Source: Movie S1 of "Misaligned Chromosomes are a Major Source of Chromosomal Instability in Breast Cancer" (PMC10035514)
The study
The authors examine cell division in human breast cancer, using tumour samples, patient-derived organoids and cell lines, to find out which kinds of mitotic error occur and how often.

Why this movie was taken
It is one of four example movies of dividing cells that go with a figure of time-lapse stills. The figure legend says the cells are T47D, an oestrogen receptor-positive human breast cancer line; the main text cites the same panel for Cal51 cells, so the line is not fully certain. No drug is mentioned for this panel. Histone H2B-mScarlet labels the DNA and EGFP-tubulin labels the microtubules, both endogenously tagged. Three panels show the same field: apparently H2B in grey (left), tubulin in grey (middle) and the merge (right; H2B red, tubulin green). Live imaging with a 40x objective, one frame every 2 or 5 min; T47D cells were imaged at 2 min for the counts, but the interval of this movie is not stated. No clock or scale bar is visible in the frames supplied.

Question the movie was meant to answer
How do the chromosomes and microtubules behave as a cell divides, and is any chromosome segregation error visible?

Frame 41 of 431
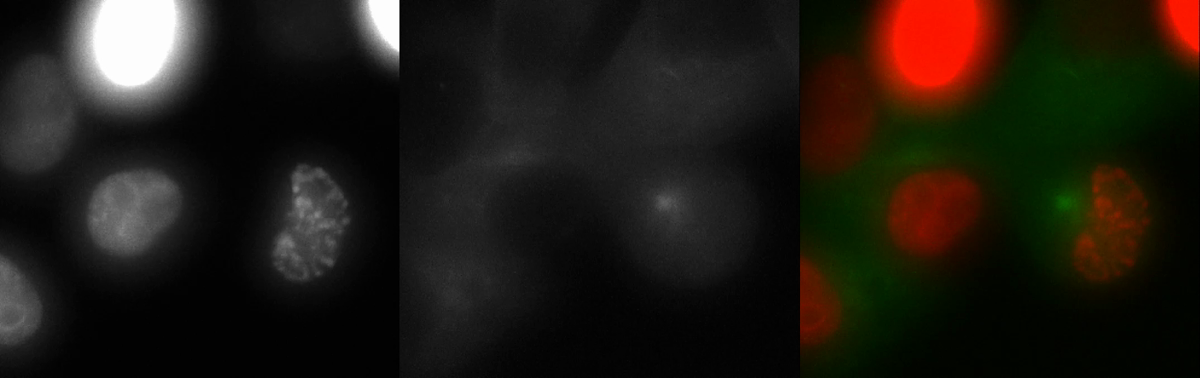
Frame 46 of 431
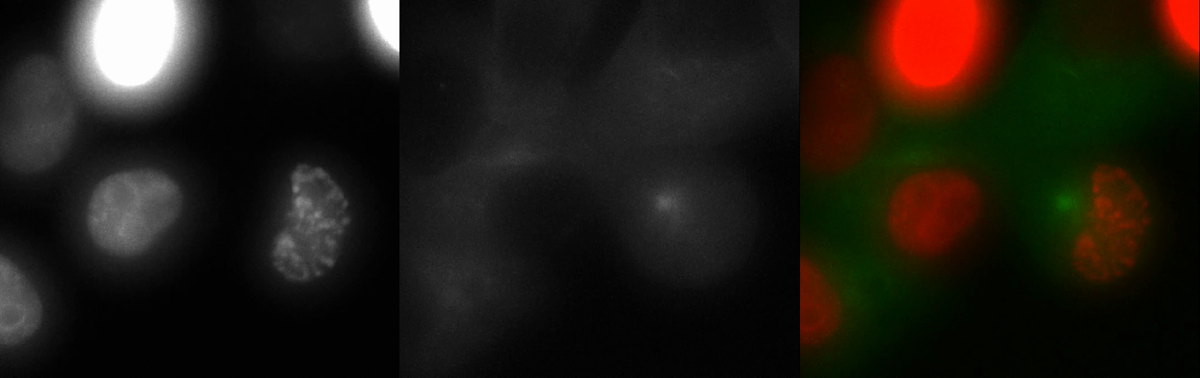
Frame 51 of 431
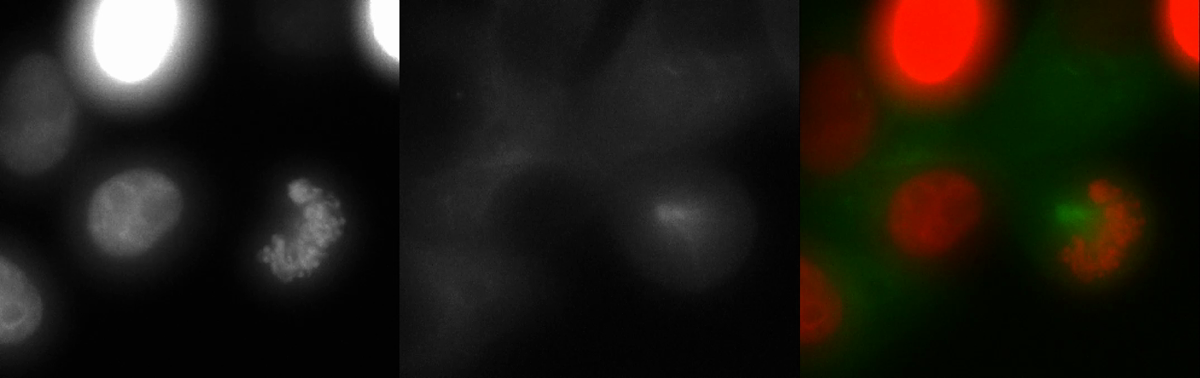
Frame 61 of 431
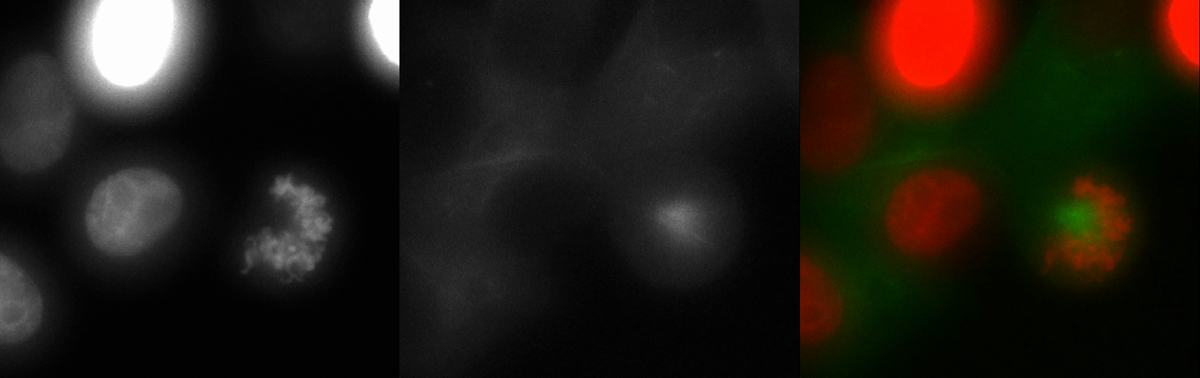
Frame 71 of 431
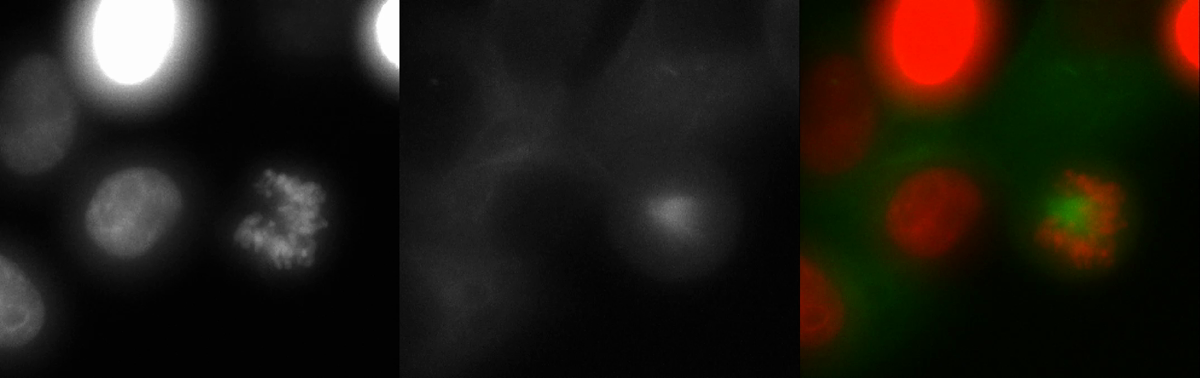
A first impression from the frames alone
Single aster and rosette give way in one time point to a long bipolar spindle: a tilt, or a late opening of nearly unseparated poles. Frames: one tubulin focus is resolved at envelope breakdown (41). Chromosomes curve around one tubulin mass (51-99), then form a ring around a compact core (123-136). One imaging step later a long, two-ended spindle is present (145) with chromosomes unevenly placed along it. My notes favoured an end-on spindle swinging into view. However, a rosette around unseparated poles also looks like this, and the crowding of chromosomes toward one pole at 145 is not what a symmetric ring turned edge-on would show. Established: late centrosome separation passes through monopolar-like geometry and promotes faulty attachments in other cells. Inference: the late chromosomes here may stem from late pole separation.

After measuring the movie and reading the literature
Apparent single-poled spindle is probably seen end-on
In one dividing breast cancer cell, a ring of chromosomes around a single microtubule clump turns into a two-ended spindle, and most of the measurements fit an ordinary two-ended spindle first seen end-on and then tipping into view, although depth was not imaged.

The test that would settle this, pole position in depth, cannot be run: the frames hold no depth information, and no true monopolar cell is available as a control. What follows concerns one cell.

When a cell enters division, two centrosomes must become the two ends of a spindle. Here only one microtubule focus can be seen beside the nucleus as the envelope breaks down. Chromosomes curve around it, close into a ring about a compact core, and then a long two-ended spindle is present. Did the poles open late, or was the spindle first viewed from its end?

The sequence is real. Each time point is held for ten frames, and neighbouring nuclei and background barely move at the critical step. It is less abrupt than reported: the core's projected length is 26, 31, 34, 52 and 115 pixels at frames 101 to 141, and frame 131 is an oval intermediate roughly along the coming axis.

The end-on view fits most measurements. The ring-stage core is about as wide as the later spindle and 3.4 times as contrasted. Spread across the axis changes little while that along it doubles. The ring's centre is dark. The emerging spindle exceeds metaphase length, 115 against 91-95 pixels, odd for poles just starting to part. In one of three other movies, S3, a ring surrounds a spindle whose two poles are visible. S4 instead has poles apart in the plane from the crescent stage, and S2 starts too late.

Some measurements go the other way. A tilt of about 60 degrees in one roughly two-minute step is faster than the rotations seen in-plane. Background-subtracted tubulin falls by about a third across the step. The ring is closed, which is the published look of a true monopolar spindle. S3's core is also less compact than S1's. I put the end-on reading at about 80%, with late opening and a mixed case at about 10% each.

Crowding of chromosomes toward one pole at 141 is real (skew +0.74), but an end-on view would hide it, so it does not exclude tilt. That late chromosomes come from late pole separation is untested. Whether the poles were close together at envelope breakdown is undecided.

The paper labels this cell 'normal division' and shows the crescent and the plate, not the ring or the tip. Itoh and colleagues already described a rosette that mimics a monopolar spindle although its poles lie in different focal planes; late separation and its errors in tumour cells are reviewed in PMC9101661. This is a known geometry, useful mainly as a caution when reading such movies.

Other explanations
Late opening of nearly unseparated poles at or after the ring stage (about 10%). For: only one focus is resolved at 1-41, the closed ring looks monopolar, most of the lengthening is in one step, and a 60-degree tilt per step is fast. Against: size and brightness match, dark hole, overshoot in length, the S3 ring with two poles, and the speed required.
Mixed case (about 10%): a short spindle both lengthens and tips. For: mask signal rises 81k to 129k between 105 and 135, so microtubules were probably still being added; this would also ease the required tilt speed. Against: nothing decisive.
Early stage, a separate question: at envelope breakdown (41) the poles were either close together or stacked in depth on one side of the nucleus. Undecided here; separation during 41-101 stays open and would be ordinary in tumour cells (PMC9101661).
Late chromosomes caused by late separation: untested, one cell. The unequal crowding at 141 does not exclude tilt, because an end-on view hides position along the axis.
Splice, stage jump, refocus or saturation: no sign.

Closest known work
PMC5832872 (Itoh et al., Sci Rep 2018), opened, checks. Same: in HeLa cells a chromosome rosette forms when both centrosomes are on one side of the nucleus at envelope breakdown (45.5%, 86 of 190), it 'looks similar to a monopolar spindle', but 'even when centrosomes look un-separated in projected images they are, in fact, well separated on different focal planes'; crescent, then equatorial ring, then plate. Differs: HeLa rather than breast cancer cells; no rapid tipping is described in the passages read. Point for the rival: they say true monopolar chromosomes form a closed circle and rosettes a crescent; S1 is closed at 121-131, although their later equatorial ring is also closed. Left as new: only the same look in one cell of another line, and an inferred fast tip.
PMC9101661 (review, Cells 2022), opened, a check: tumour cells often separate centrosomes after envelope breakdown, with rosettes, more faulty attachments and late-aligning polar chromosomes. This is the reader's hypothesis, already in print.
PMC7262599 (Cell Rep 2020), opened in part, a check: centrosome positioning under the nucleus in prophase; background only.
PMC4949487 (HeLa focal adhesions and spindle tilt): seen in search a check only, not opened.

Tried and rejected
Total-tubulin conservation does not discriminate: both tilt and opening conserve mass, and the answer depends on background choice (-6% raw, -32 to -36% after subtraction). Spread across the axis is consistent with tilt, but opening could mimic it. The fixed-threshold mask failed on late S2 and metaphase S3 (low contrast), so those rows of a check are not used; a band-pass extent was used instead. Band-pass filtering for two foci at 41-111 found no clean pair, only a wedge with a bright left end. A time gap or focus change was looked for and not found. Literature searches for rapid z-tilt of prometaphase spindles found nothing closely matching.

